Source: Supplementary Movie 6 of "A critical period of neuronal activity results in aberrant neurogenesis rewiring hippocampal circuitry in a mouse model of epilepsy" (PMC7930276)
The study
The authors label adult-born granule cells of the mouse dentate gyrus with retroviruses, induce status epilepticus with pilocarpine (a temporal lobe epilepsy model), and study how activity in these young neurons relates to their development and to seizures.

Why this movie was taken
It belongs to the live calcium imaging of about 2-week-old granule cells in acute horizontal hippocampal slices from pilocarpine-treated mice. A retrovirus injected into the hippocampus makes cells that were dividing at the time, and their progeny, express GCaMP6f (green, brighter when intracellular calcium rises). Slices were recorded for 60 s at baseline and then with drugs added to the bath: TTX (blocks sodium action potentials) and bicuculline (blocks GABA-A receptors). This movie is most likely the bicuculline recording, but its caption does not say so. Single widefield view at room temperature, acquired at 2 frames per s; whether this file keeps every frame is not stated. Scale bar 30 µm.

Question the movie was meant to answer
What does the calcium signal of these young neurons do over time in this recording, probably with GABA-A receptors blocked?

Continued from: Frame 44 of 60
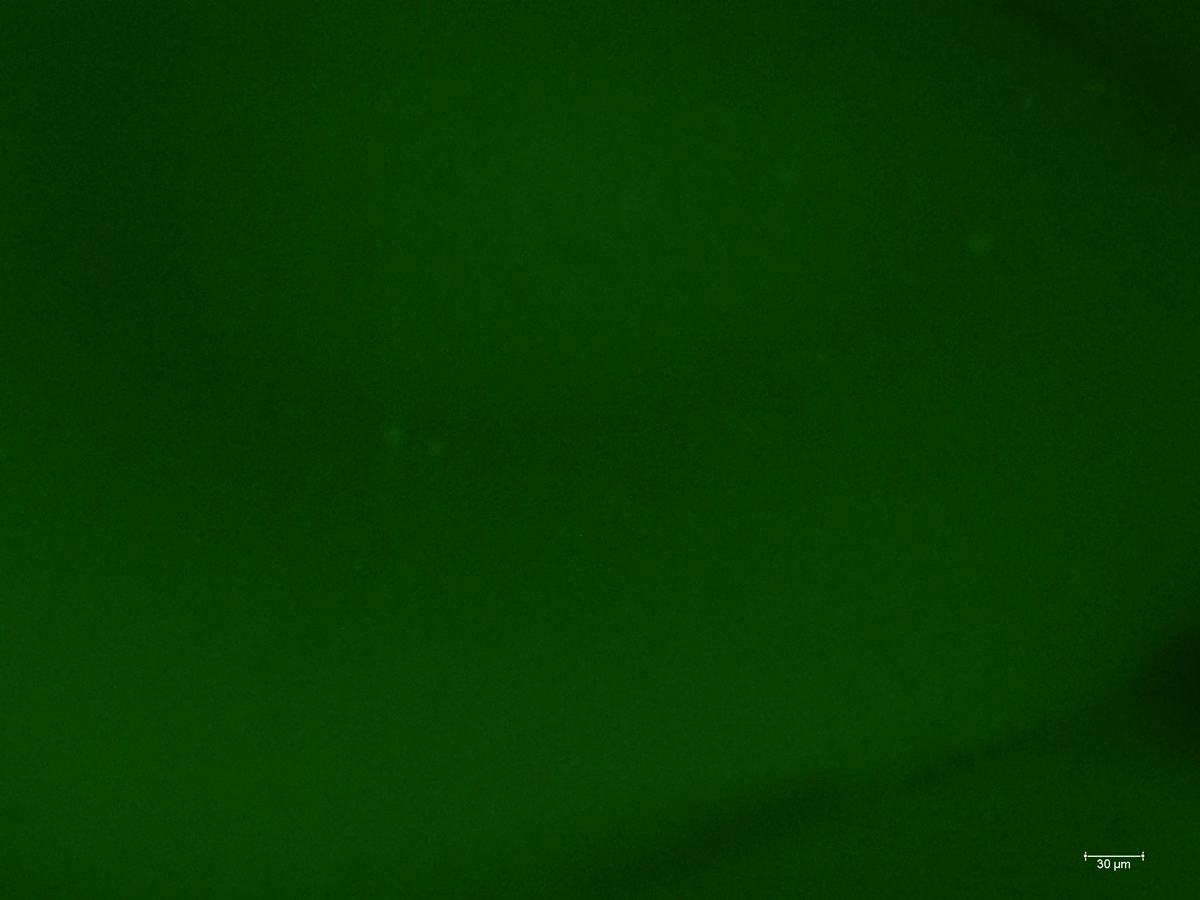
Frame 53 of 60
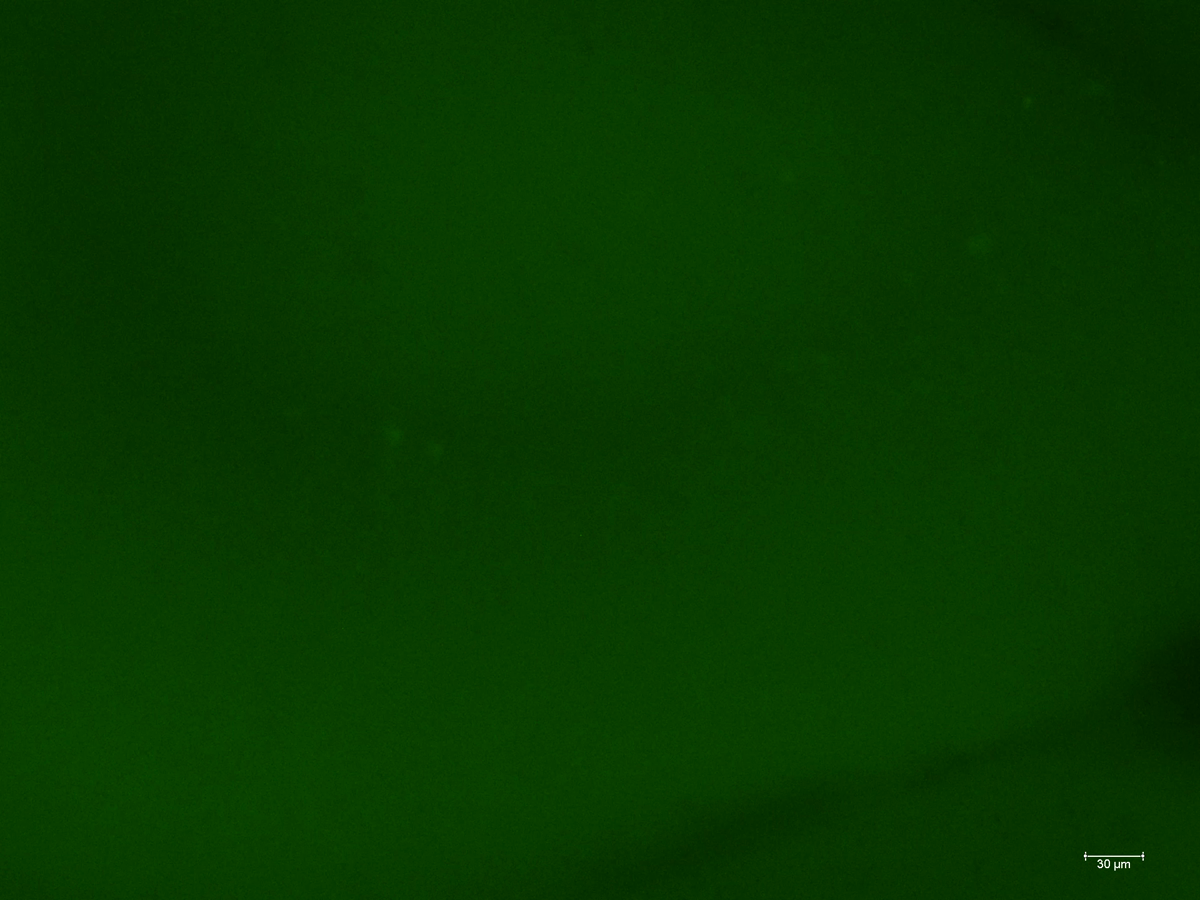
The labelled granule cells stay near resting calcium, with no new transient in any frame of this interval. The soma near the tissue margin only flickers, with no sign of an event. The paired cells hold their faint signals, and the smaller one has not fired again since its two transients. The cell that was bright at the start has not visibly become active again.

About 26 s have passed if every frame was kept. The only clear calcium signals so far are the early decline of the cell near the tissue margin and the two closely spaced transients of the smaller paired cell, which came after that decline. If GABA-A receptors are blocked, removing that inhibition has probably not been enough to sustain firing in these young cells or to drive them together, although small or out-of-focus events could be hidden in the haze.

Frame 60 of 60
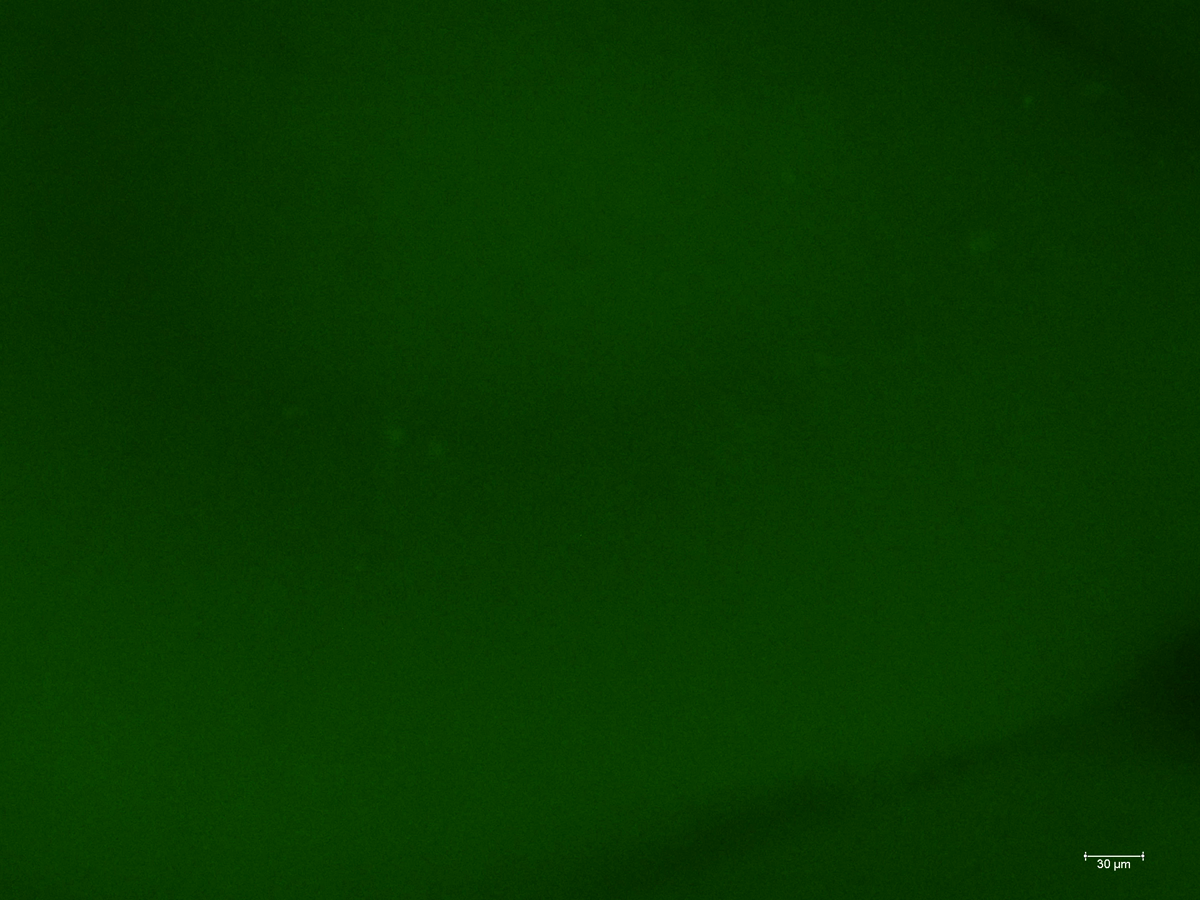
The labelled granule cells end the recording near resting calcium. The soma near the tissue margin wavers without a sustained rise, the paired cells stay faint, and the cell that was bright at the start remains dim. No visible cell shows a transient in this last interval.

Across the recording, one cell lost a raised signal from the first frame onward and one of the pair fired two brief, reversible transients close together, with no shared discharge. This sparse, unsynchronised pattern fits young cells that fire when their own input or excitability permits. If bicuculline is present, GABA-A block has not visibly recruited them together; loss of a depolarising GABA drive and weak glutamatergic input could both contribute. The movie on its own cannot show whether the drug lowered, raised or spared their activity.

The 60 frames span about 30 s if all were kept, but if they cover a full 60 s recording, the intervals and decay times given earlier double.

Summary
Granule cells about two weeks old can turn modest excitation into spikes because of their high input resistance (known from other work). Spikes open calcium channels, GCaMP6f brightens, and pumps and exchangers then clear the calcium.

The visible labelled cells lie mostly along the hilar edge of the granule cell layer, and most stayed near resting calcium. The cell near the tissue margin was brightest in the first frame and dimmed smoothly from then on (time constant about 3.4 frames), levelling off by about frame 10, probably as an earlier calcium rise cleared.

The smaller of the paired cells fired two transients. The first began within one frame at frame 15, reached about four times the resting signal and had halved by frame 17. The second began at frame 18, reached nearly five times rest and decayed with a time constant of about 2.5 frames, back to rest by frame 26. The cell then stayed quiet to frame 60.

If every frame was kept, the onsets fall at about 7 and 8.5 s of 30 s; if the file spans 60 s, these times double.

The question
Calcium in one young neuron rose briefly twice and recovered. A second cell had a high signal that was already falling at the start. No other visible cell showed a clear transient in any frame. Activity was therefore sparse, with no sustained rise and no shared discharge, although small or out-of-focus events could be hidden in the haze.

Supplementary Movies 4 and 5 show this same field. In Movie 4 the smaller cell is far more active: it starts bright, falls quiet by about frame 9, then from frame 23 rises and holds a plateau for nearly 30 frames at about twice the peak reached here. In Movie 5 no cell shows a transient. If the three are baseline, TTX and bicuculline, as their order suggests, this cell's calcium activity needed sodium spikes and was lower, but not abolished, with GABA-A receptors blocked. That would fit depolarising GABA helping to drive it. The drug labels and recording order are not stated, focus differs between the recordings, and this is one cell in one slice, so chance or rundown could also explain it.

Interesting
The smaller cell fired a close pair of transients and then fell silent, where Movie 4 shows it holding a long plateau. GABA may sustain such plateaus, while glutamate or intrinsic excitability still starts brief bursts; T-type channels give immature granule cells low-threshold calcium spikes in other work (PMC11974363). I am confident of the pair, but unsure of its cause. Washing bicuculline out, and adding glutamate receptor or T-type blockers during cell-attached recording, would test this.

Its neighbour, about 20 µm away, did not brighten at either onset. The two cells may receive different inputs or differ in maturity. My confidence that they were independent here is fairly high, but two events are few. Longer recordings and paired recordings could compare their inputs.

The cell near the margin was brightest at the very first frame. Cells that are already bright at the first frame and then fade also appear in Movies 4, 7 and 8, so switching on the light or starting the recording might contribute; chance is also possible. My confidence in a calcium explanation is moderate, because the decay shape fits but the onset was not seen. Recording before and after light onset at low intensity, with a calcium-insensitive fluorophore in the same cells, would separate calcium from bleaching or focus.

